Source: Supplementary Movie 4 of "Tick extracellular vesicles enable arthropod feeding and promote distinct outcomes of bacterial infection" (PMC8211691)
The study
The authors collect extracellular vesicles from tick cell lines, salivary glands and saliva, characterise them, and test what they do in tick feeding and in bacterial infection of mice. To study the vesicles' role, they silence tick SNARE genes by RNA interference.

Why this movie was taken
It is the control recording for silencing of the SNARE gene vamp33. Cultured Ixodes scapularis ISE6 cells were transfected with scrambled RNA for 24 h, then left in vesicle-free medium for 18 h. The medium was cleared by centrifugation, passed through a 0.22 µm filter and ultracentrifuged, and the vesicles were resuspended in PBS. The movie is a nanoparticle tracking recording (NanoSight) of this suspension: no cells are in view. It is a single greyscale panel; in this method bright spots are light scattered by particles moving in liquid, and no fluorescent marker is mentioned. 240 frames; frame interval and scale are not given, and no clock or scale bar is printed.

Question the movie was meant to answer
How many particles are in the control sample, and what sizes are they, for comparison with vamp33-silenced cells?

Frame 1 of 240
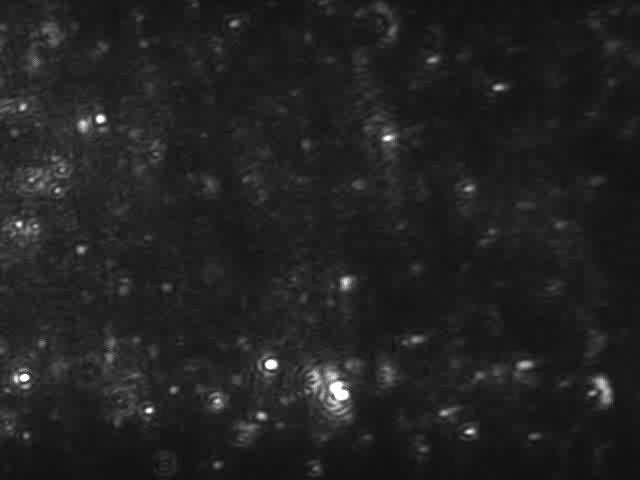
ISE6 tick cells with their secretory machinery intact should have released these particles into the medium before filming. Animal cells generally shed extracellular vesicles in two ways: exosomes are freed when multivesicular bodies fuse with the plasma membrane, and microvesicles bud directly from the surface. Vesicle-side SNAREs such as VAMPs pair with partners on the target membrane to drive fusion; in human breast cancer cells VAMP-7 does this for exosome release (PMC10497535). Losing vamp33 could therefore block the exosome route or change what is released. Scrambled RNA should leave that route working, making this sample the baseline for number and size.

Now separated from the cells, the vesicles are passive bodies in PBS, jostled by water molecules. Smaller ones diffuse faster, so their tracks will give hydrodynamic diameter; a single frame cannot.

The suspension already looks well populated and mixed, with roughly 80 clear scatterers and about as many faint ones. Scattering rises steeply with size, so the brightest could be larger vesicles or clusters, but depth and uneven light also set brightness, and the rings around some reflect diffraction and focus, not membrane. The irregular, very bright body among the lower particles could be an aggregate, perhaps formed during pelleting, or several close particles whose scatter overlaps; one frame cannot tell. Scatter alone cannot distinguish vesicles from protein aggregates.

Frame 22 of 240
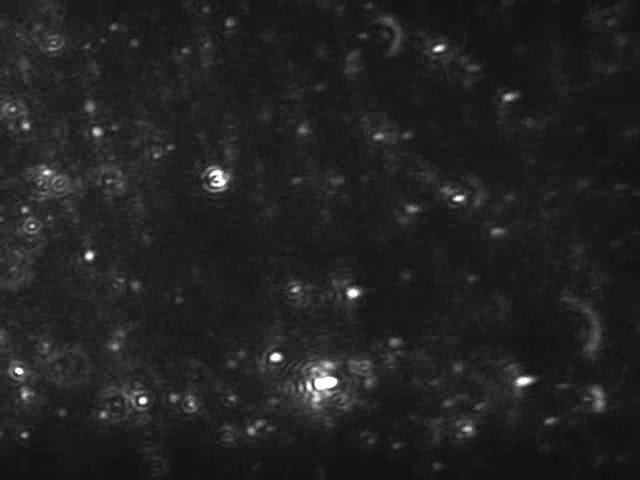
The vesicles are diffusing independently. Neighbouring scatterers shift by small amounts in different directions, with no shared drift. Water molecules are therefore doing most of the moving, which is what sizing requires. The faintest, probably smallest, particles cannot be matched reliably across these intervals, whereas several bright ones remain traceable.

The very bright lower body changes from a roughly upright pair of lobes to a sideways pair while shifting only slightly. An elongated cluster turning over would do this, but so would two close particles moving past each other, or changing interference between them.

A strong ringed, "3"-shaped scatterer replaces a dim blur left of centre from one frame to the next, then creeps only a little. It nearly vanishes for a single frame soon afterwards, and again briefly later, each time returning with the same pattern in almost the same place. Slow diffusion through depth would not switch a particle off and on so quickly, so fluctuating local illumination or interference is more likely, and nothing suggests a new vesicle formed. Brightness is therefore an unreliable guide to size. The overall population shows no clear change.

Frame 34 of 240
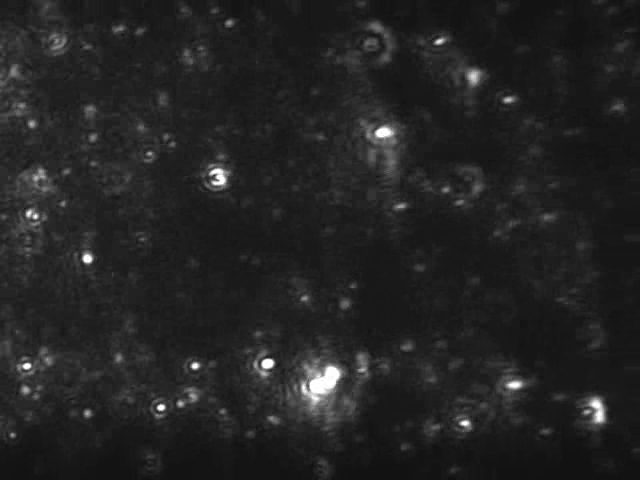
The vesicles keep diffusing independently, and some become easier or harder to detect, so the count depends on averaging over time. At lower left, one compact scatterer wanders right while the bright neighbour beside the large bright body ends up further left, which rules out bulk flow as the main motion. Above centre right, a faint particle becomes strong, though with dips on the way, while one above the bright body fades unevenly. A sharp scatterer appears late in the lower field. Changing depth or fluctuating scattering could explain these; nothing shows vesicles forming, fusing or bursting.

The "3"-shaped scatterer creeps only slowly, as a large particle or clump would; a surface that hinders it is possible, but it is not fixed in place. It dims for a single frame and recovers the same pattern, which points to changing illumination or scattering more than to depth.

The large bright body's lobes turn diagonal, merge and separate again. That fits irregular rotation, interference or two particles lying close together.

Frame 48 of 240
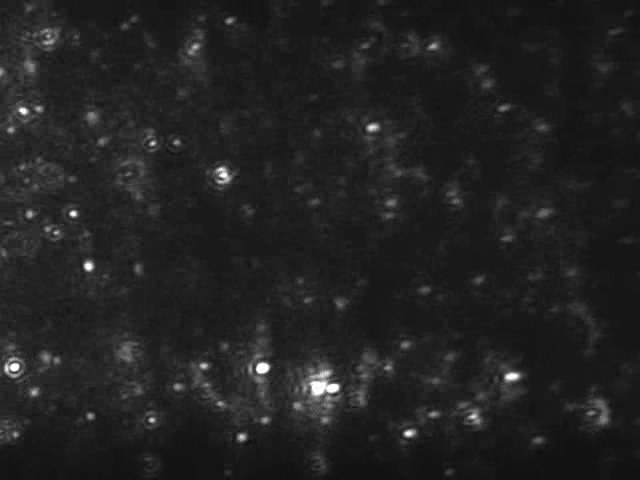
The vesicles are still diffusing independently, and their scattering changes much faster than their positions. The "3"-shaped scatterer almost vanishes for one frame, returns, then dims twice more while barely moving, so it is not travelling in and out of depth. The ringed particle at upper left is bright during two of those dips, and the neighbour beside the bright lower body stays strong, so uniform lamp or laser flicker is unlikely. Uneven coherent illumination, interference with nearby scatterers, or rotation of non-spherical particles could explain it.

Depth changes remain plausible for a sharp particle that appears in the lower field and persists. Either effect can break tracks and make momentary counts unreliable.

The bright lower body begins to resolve into two. By about frames 39–43 a compact right-hand body has its own outline, with a dark gap between it and its partner; the gap then narrows and fills with glare. Two close particles now fit better than one turning aggregate, although a loosely joined pair is still possible. The overall population shows no clear change.

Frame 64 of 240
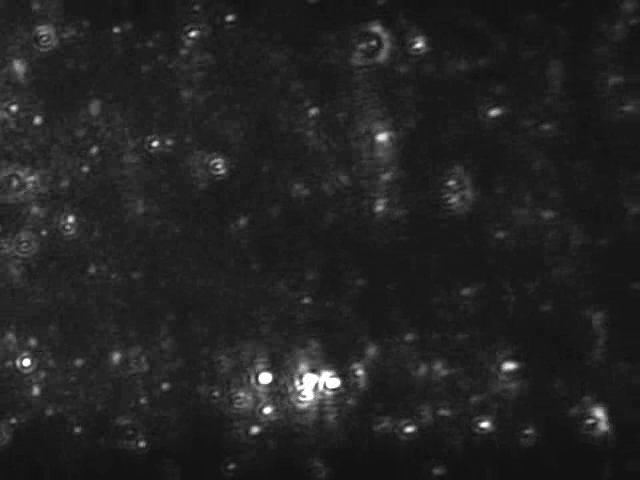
The vesicles remain in passive Brownian motion, and one particle in the bright lower cluster goes on behaving as a separate body. The compact right-hand scatterer keeps its own outline while a dark gap opens, is bridged and reopens beside it, and the larger mass to its left breaks into changing lobes. This favours several close particles over one rotating aggregate, although interference fringes distort their apparent boundaries. Whether they are loosely attached or simply neighbours is unclear, and the changing gaps do not demonstrate fusion or splitting.

A bright particle at mid-left holds nearly still, fades out over a few frames, flashes back at the same place and fades again by the end. Bursting would not allow that return, so its scattering or illumination must have changed. The "3"-shaped particle again nearly vanishes and returns close to its old position, and the incomplete ring at upper centre, present since the start, brightens and fades in place, probably a strong scatterer out of focus. Broken tracks and overlapping scatter could therefore bias counts and sizes, but the overall population shows no clear change.

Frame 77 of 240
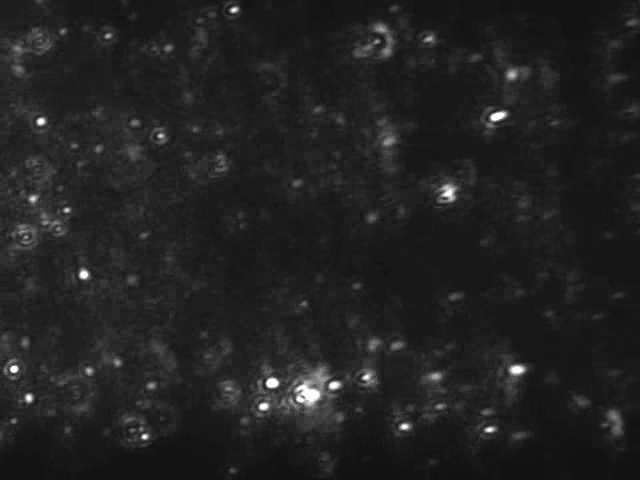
The vesicles are still moving passively. Over this interval, several bright particles on the right edge further right, but others nearby move left, and the ringed one at lower left also moves left, so no common flow carries them all.

The right-hand body beside the bright cluster stays separated by a clear gap after the interval's start, strengthening the case for an independent neighbour rather than a lobe of one aggregate. A third bright lobe flares between them, then is gone within a couple of frames. That is too brief to show a particle joining or detaching, and changing scattering or interference is more likely.

At mid-left, the bright particle that had faded returns at once and persists at the same site, dimming once while shifting little. It is the same body becoming detectable again, not a newly formed vesicle, and a tracker could count it twice. Right of centre, a compact scatterer emerges beside a fading diffuse patch. Traces of the patch remain, favouring two overlapping particles over one coming into focus. Such overlap could merge or switch tracks, biasing the control's size estimate, but overall abundance shows no clear change.

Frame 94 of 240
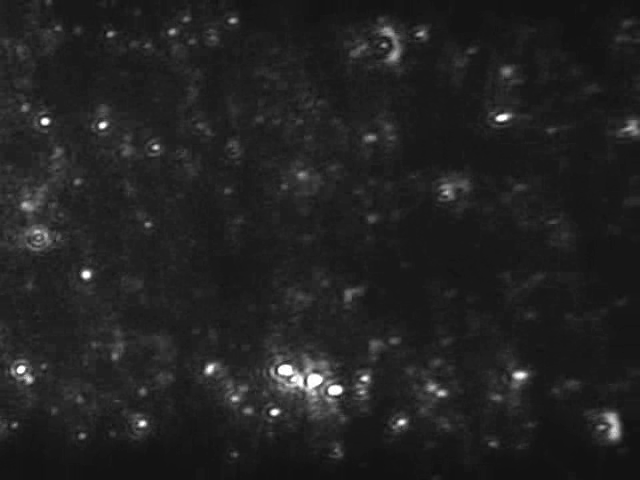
Brownian motion is rearranging the particles in the bright lower cluster, which makes a single rigid aggregate very unlikely. The left-hand neighbour creeps up and right toward the central body, while the right-hand one first moves away and then partly closes its gap. These are probably several neighbouring vesicles or small clumps. The faint bridge between the left and central bodies could be overlapping scatter, so it does not show membrane fusion.

The ringed particle at lower left moves right, reversing its earlier leftward shift, as a random walk would allow. Others still move in mixed directions.

The sharp mid-left particle nearly disappears, then returns close to its old position, supporting changing detectability over formation or bursting. The "3"-shaped scatterer left of centre flashes back strongly several times early on, then stays weak while drifting upward; its slow travel argues against a particle stuck to a surface, so a large, slowly diffusing one fits better. Such interruptions could split one vesicle into several short tracks, but overall abundance shows no clear change.

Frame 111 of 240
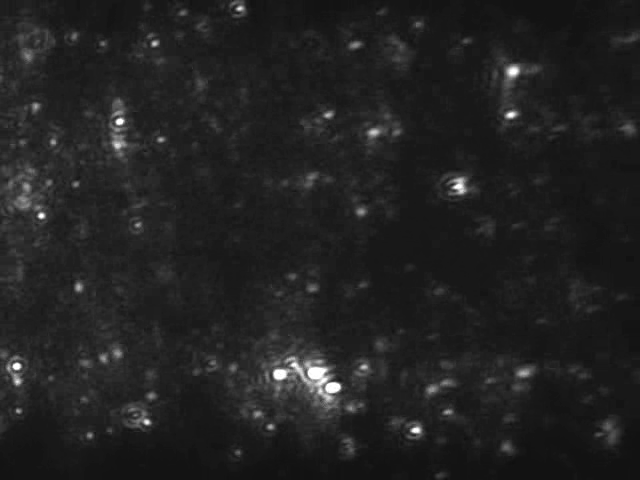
The vesicles' Brownian motion now partly undoes the previous rearrangement in the lower cluster. The left body first stays close to the central one, then backs away, while the right body draws nearer from the other side before easing out again. Spacings that change in opposite senses are hard to reconcile with one rigid clump, so separate neighbours remain the better reading. The bright bridges between them appear and fade faster than the bodies move, so they are probably interference, not fusion.

Displacements still lack a common direction. An upper-left particle creeps right over many frames, while the sharp mid-left one shifts left and down. That latter particle dims, recovers along the same path, then dims again, supporting a single vesicle or clump whose scattering varies. The incomplete ring at upper centre blinks repeatedly, strong a frame before the end and almost lost in the last. Depth could not change so fast and so often, so local illumination or interference is the likelier cause, and nothing shows rupture.

Overall abundance shows no clear change, as expected for a cell-free suspension with no ongoing secretion.

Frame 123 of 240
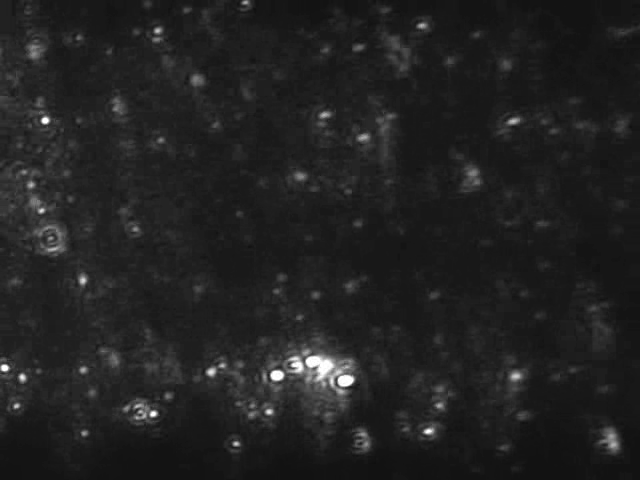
The vesicles keep up independent Brownian motion, and the lower cluster opens again: its right-hand body moves away from the central one early in the interval and then stays apart, while the central body creeps upward and the left one shifts little. These uneven displacements fit separate neighbours. The glare that flares late between the central and right-hand bodies leaves both in place, so it is more likely changed scattering or interference than a particle joining.

A "3"-shaped particle right of centre, distinct from the one first seen left of centre, dims and returns twice while creeping right, then slightly up. Its pattern survives each dip, as expected if only the light it scatters is fluctuating.

A ringed scatterer at mid-left, already detectable before this interval, is lost at the start, fluctuates and ends strong; it is an out-of-focus particle regaining its signal. At upper left, a faint particle flares sharply and dims near the same place, so flickering scatter rather than vesicle turnover can explain its momentary gain. Overall abundance shows no clear change.

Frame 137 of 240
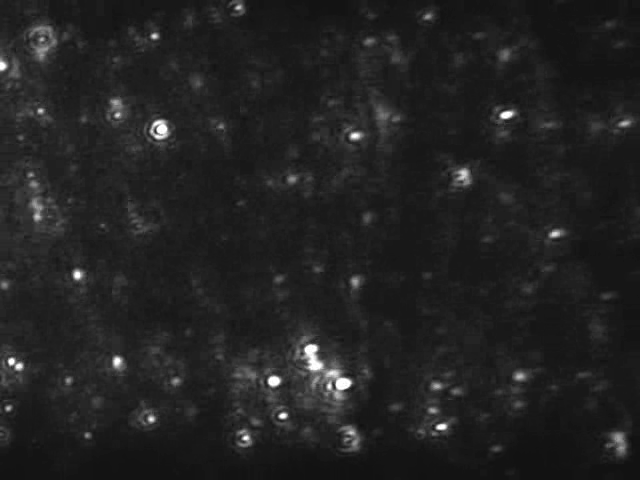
The vesicles are still diffusing passively, and two at lower left show how crowding can mimic fusion. A ringed scatterer and its compact neighbour become one spot, separate again, then finish as one. A return within a few frames favours overlap or fading of one partner over membrane merger, and a momentary count could miss a particle.

In the bright cluster, the central body moves up and the left one slightly down while the right barely shifts, again fitting separate neighbours. The glare beside the central body vanishes early, then returns and lasts as a distinct lobe. My preference for interference there was too firm; a third, intermittently detected particle is now equally plausible.

At upper left, the particle that had just faded regains a strong ringed image within one frame, then dips twice for single frames while holding nearly the same place, whereas the mid-left ringed one fades unevenly. These independent changes probably reflect local illumination or interference, rather than vesicle turnover. Overall abundance shows no clear change.

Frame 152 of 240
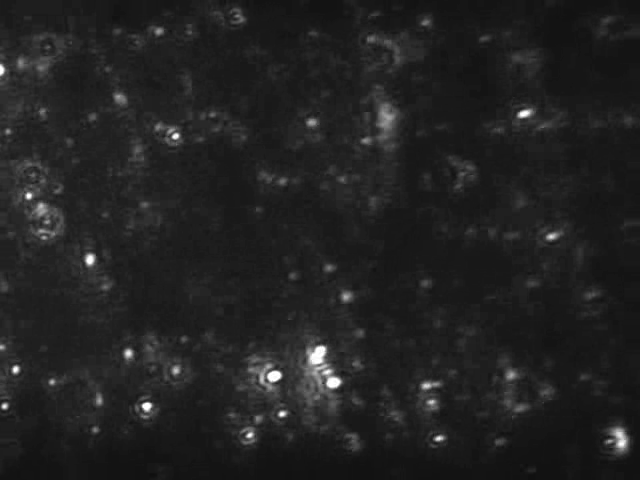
The vesicles' Brownian motion is closing the lower cluster again. Its right-hand body holds its place at first, then moves left toward the central one and stops, while the left-hand body rises only slightly, as expected for separate neighbours. The lobe under the central body repeatedly merges with it and breaks into stripes within a few frames. Those stripes tip my view back toward interference, though a third overlapping particle is still possible, and nothing here shows membrane fusion.

The sharp mid-left particle now moves right and up, reversing its earlier leftward, downward path, which fits a free random walk.

The ringed scatterers at upper left weaken, and beside one of them a faint body flares strongly once, then fades almost in place, so it was already there. The incomplete ring at upper centre returns near its old site, so its earlier loss was probably a temporary lapse in detection. Both cases show how one vesicle could be counted as several tracks. Overall abundance shows no clear change.

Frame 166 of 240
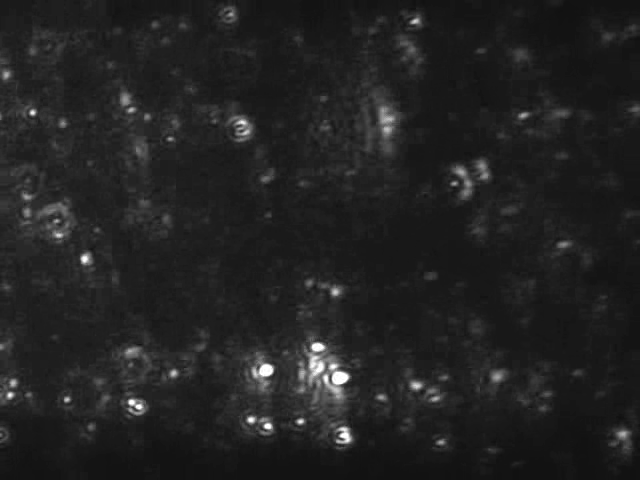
The vesicles are still diffusing independently, and the lower cluster loosens slightly: its right-hand body moves right and up early, then holds, while the left-hand one drifts left. The spot under the central body separates sharply, merges and breaks into stripes again, so interference and a third particle both remain possible.

A "3"-shaped scatterer at upper left-centre, dim as the interval opens, strengthens and persists with little movement. It could be the one first seen left of centre, which had been drifting that way, but the long faint stretch between them prevents proof. Another strengthens in the lower field beside the one already at the top edge. Several unrelated particles share this pattern, and the patterns are ordered across the field: rings on the left, "3"s in the middle, crescents on the right. That points to an optical signature of particles away from focus rather than vesicle or clump shape, so rotation of odd-shaped bodies, which I offered earlier, is a weaker explanation. Size must come from displacement.

At lower left, the ringed particle resolves into two spots at the end, probably the same overlapping pair as before, not a dividing vesicle. Overall abundance shows no clear change.

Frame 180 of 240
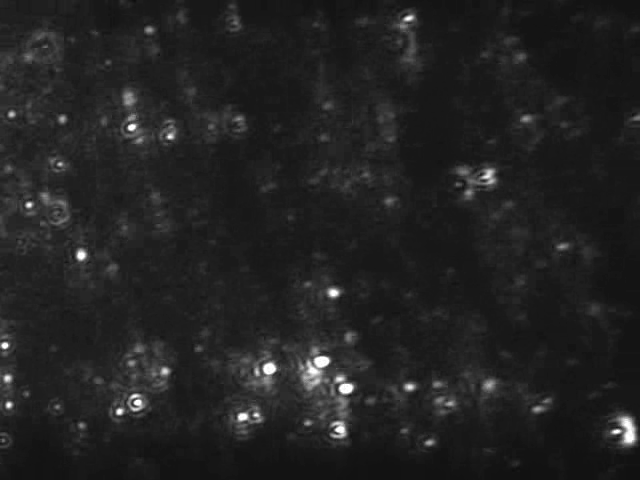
The vesicles are still diffusing independently, and at lower left Brownian motion now separates the pair whose overlap earlier mimicked fusion. Their spots merge briefly, then a compact particle emerges below and left of its ringed partner and moves farther from it. This supports two neighbouring particles rather than a fused or dividing vesicle.

In the bright cluster, the right-hand body moves down first, while the central one descends mainly later; the left one shifts little. Such staggered motion again argues against a rigid clump. The glare below the central body turns compact, bridges downward and breaks into stripes, so its origin remains unresolved.

Near the lower right edge, a scatterer flares, almost vanishes and returns bright in place, too abruptly for slow diffusion through depth to be the best explanation. Varying illumination or interference is more likely. By contrast, the particle above the cluster sharpens and stays compact, plausibly approaching focus. Overall abundance shows no clear change.

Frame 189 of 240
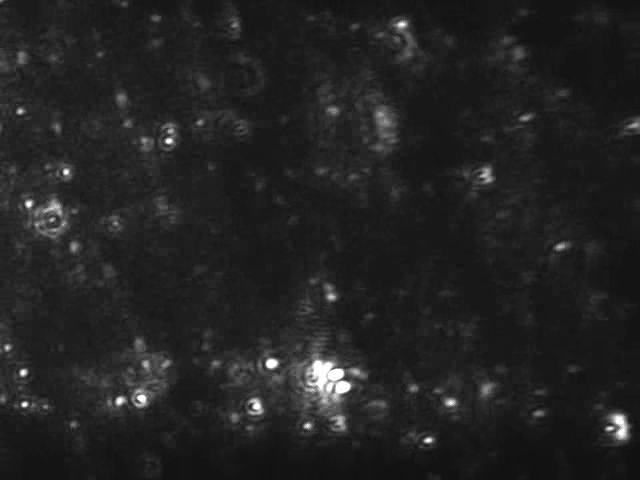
The vesicles are still diffusing independently, and Brownian motion now brings two neighbours in the lower cluster close together. The central body descends, then moves right until only a narrow gap separates it from the right-hand body, which barely shifts; the left-hand body ends slightly higher. One partner doing nearly all the approaching fits separate particles, and the surviving gap gives no sign of fusion.

An irregular bright mass builds left of the central body as it moves away. It lasts longer than earlier bridges, so a further particle becoming detectable gains some support, though overlapping fringes remain possible.

At lower left, the separated pair trade brightness: the compact particle becomes the stronger, then the ringed one does. Scattering clearly varies without either changing place much. In the next pair toward the cluster, the compact member fades, leaving its ringed neighbour, so detection was probably lost rather than membranes merged. A broad striped patch at upper centre flares and weakens, plausibly a strong scatterer far from focus. Overall abundance shows no clear change.

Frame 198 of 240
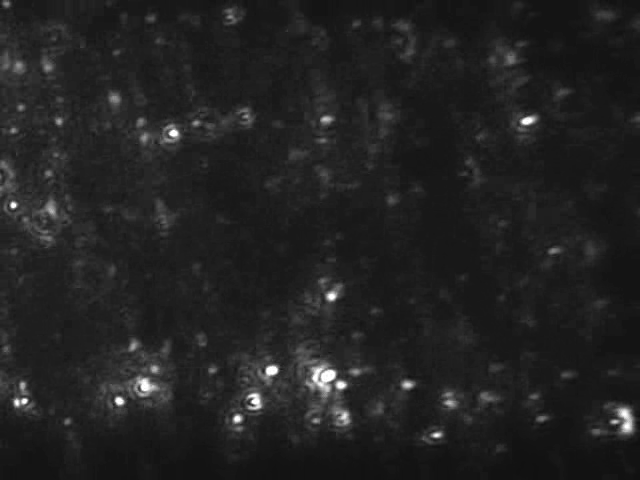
The vesicles are still diffusing independently, and Brownian motion undoes the last approach in the lower cluster. The central body drifts back left, mainly in the second half, while the right-hand one barely shifts, then dims sharply. That loosens the close pair without any sign of fusion, though the dimming makes the gap look wider than it is. The bright mass left of the central body breaks into stripes, rebuilds and mostly disappears, so the extra particle I favoured is no better supported than interference.

At lower left, the ringed particle moves steadily up and right while its compact neighbour returns nearly to its starting height, which again fits separate particles. In the next pair, the faded compact member flares twice near its old place, confirming that detection had lapsed. Right of centre, a crescent-shaped scatterer and the "3"-shaped particle that has lain beside it for many frames brighten in turn, the crescent alone in one frame and both together in others. They are two neighbours fluctuating separately, and a tracker could easily switch between them. Overall abundance shows no clear change.

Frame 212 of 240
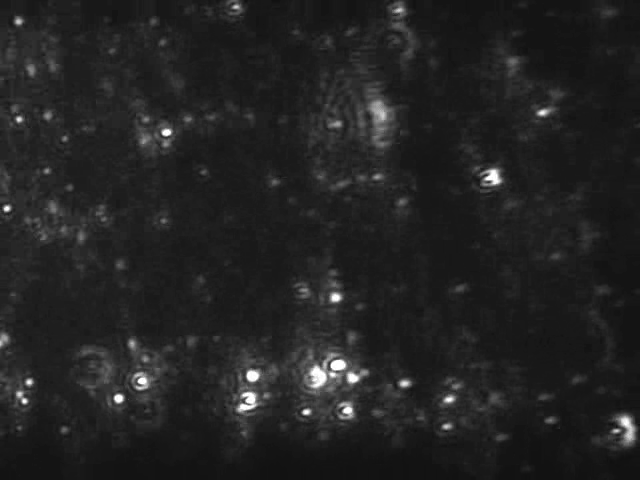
The vesicles are still diffusing independently, and Brownian motion opens the lower cluster on its left side. The left-hand body drifts left, mainly later, while the central one climbs and edges right. The right-hand body first sinks slightly, then also moves up and right, so these two briefly travel alike; with no matching motion elsewhere, chance or local coupling is more likely than flow.

The bright mass left of the central body repeatedly breaks up and rebuilds, but stays put as the central body leaves and ends with its own rings. This makes a separate, intermittently detected particle the better reading, correcting my view that it was no better supported than interference. Fringes still occur: the striped upper-centre patch shows many of them.

At lower left, the compact partner flickers and shifts up toward its ringed neighbour until their spots touch, which does not show fusion. Right of centre, the crescent is lost while its "3"-shaped neighbour fades, almost vanishes for a frame and returns in place, so one long-lived particle could again be recorded as a broken track. Overall abundance shows no clear change.

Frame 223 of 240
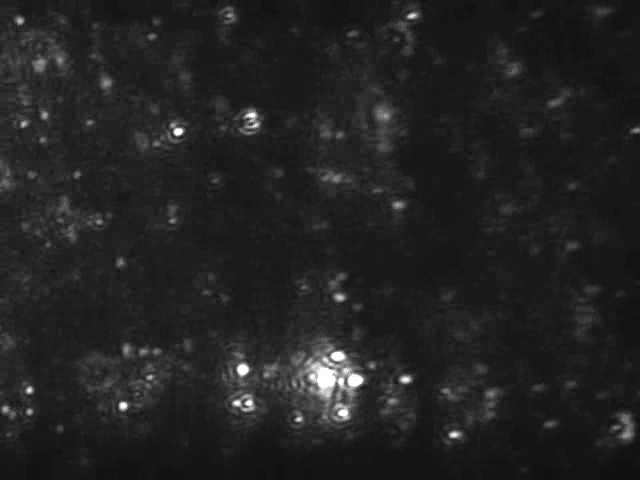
The vesicles are still diffusing independently, and the two spots that had come into contact at lower left now resolve side by side. The compact partner fades and recovers while the ringed one stays visible, so their contact was overlap rather than membrane fusion.

Farther left, the compact particle moves down while its ringed neighbour edges up and right, then dims sharply at the end. In the bright cluster, the central body climbs as the right-hand one shifts little, and the left-hand one drifts left and up. The mass beside the central body almost disappears, then flares near its old site, consistent with an intermittently detected particle, though its fringes still blur its outline.

The "3"-shaped scatterer right of centre shrinks to a compact spot and then fades almost completely, while the long-lived one left of upper centre, dim at the start, returns and dims more than once in place. These unrelated changes probably reflect depth or illumination, not vesicle loss and formation. Overall abundance shows no clear change.

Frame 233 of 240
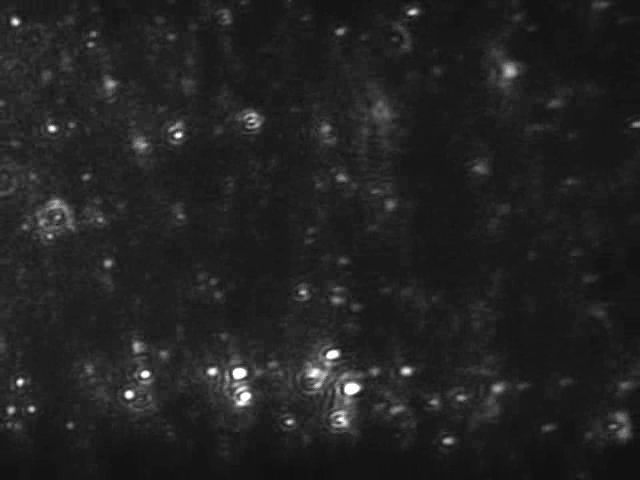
The vesicles are still diffusing independently, and random motion reverses some recent displacements. The right-hand body in the bright cluster sinks while the central one ends only slightly left of where it began, so the gap between them widens, as expected for separate neighbours. The mass beside the central body fades, rebuilds, then ends as a weaker ringed scatterer, which again favours an intermittently detected particle.

Farther left, the compact particle now climbs and edges right, reversing its descent, and its ringed neighbour regains strong scattering near its old position, so its dimming was a lapse in detection. In the touching pair beneath the left-hand body, the compact partner stops being resolved as the ringed one climbs; overlap or lost scattering can explain this without fusion.

The "3"-shaped scatterer left of upper centre almost vanishes, then returns in place. At mid-left, a ringed scatterer that was clear just before this interval blinks off and on several times at the same site, so one particle could be logged as several. Overall abundance shows no clear change.

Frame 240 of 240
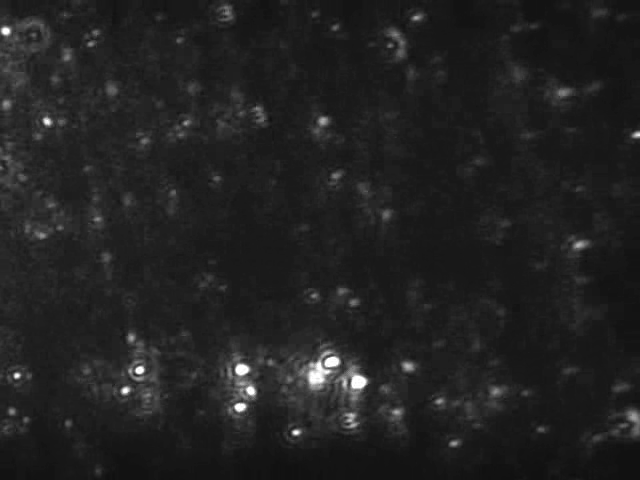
The vesicles are still diffusing independently at the end of the recording, and beneath the left-hand body Brownian motion settles one doubtful contact. The merged spot resolves again early on, and its two partners then move apart until a clear gap separates them, so their contact was overlap rather than membrane fusion. In the bright cluster, the central body sinks while the right-hand one rises and edges right late, narrowing their gap. The mass beside the central body flares, weakens and rebuilds at its usual site, again favouring an intermittently detected particle.

The compact neighbour left of the left-hand body fades in place, and the mid-left ringed scatterer flickers and is mostly lost. The ringed one at upper left, probably the same particle seen near there since the opening frames, returns with broader rings than at first, as expected if it has slowly drifted further from focus while its brightness flickered. Depth or illumination probably explains all three.

Overall abundance shows no clear change across the movie. This supports a stable baseline suspension, but its concentration and sizes require calibrated tracking, and any effect of vamp33 requires the silenced sample.

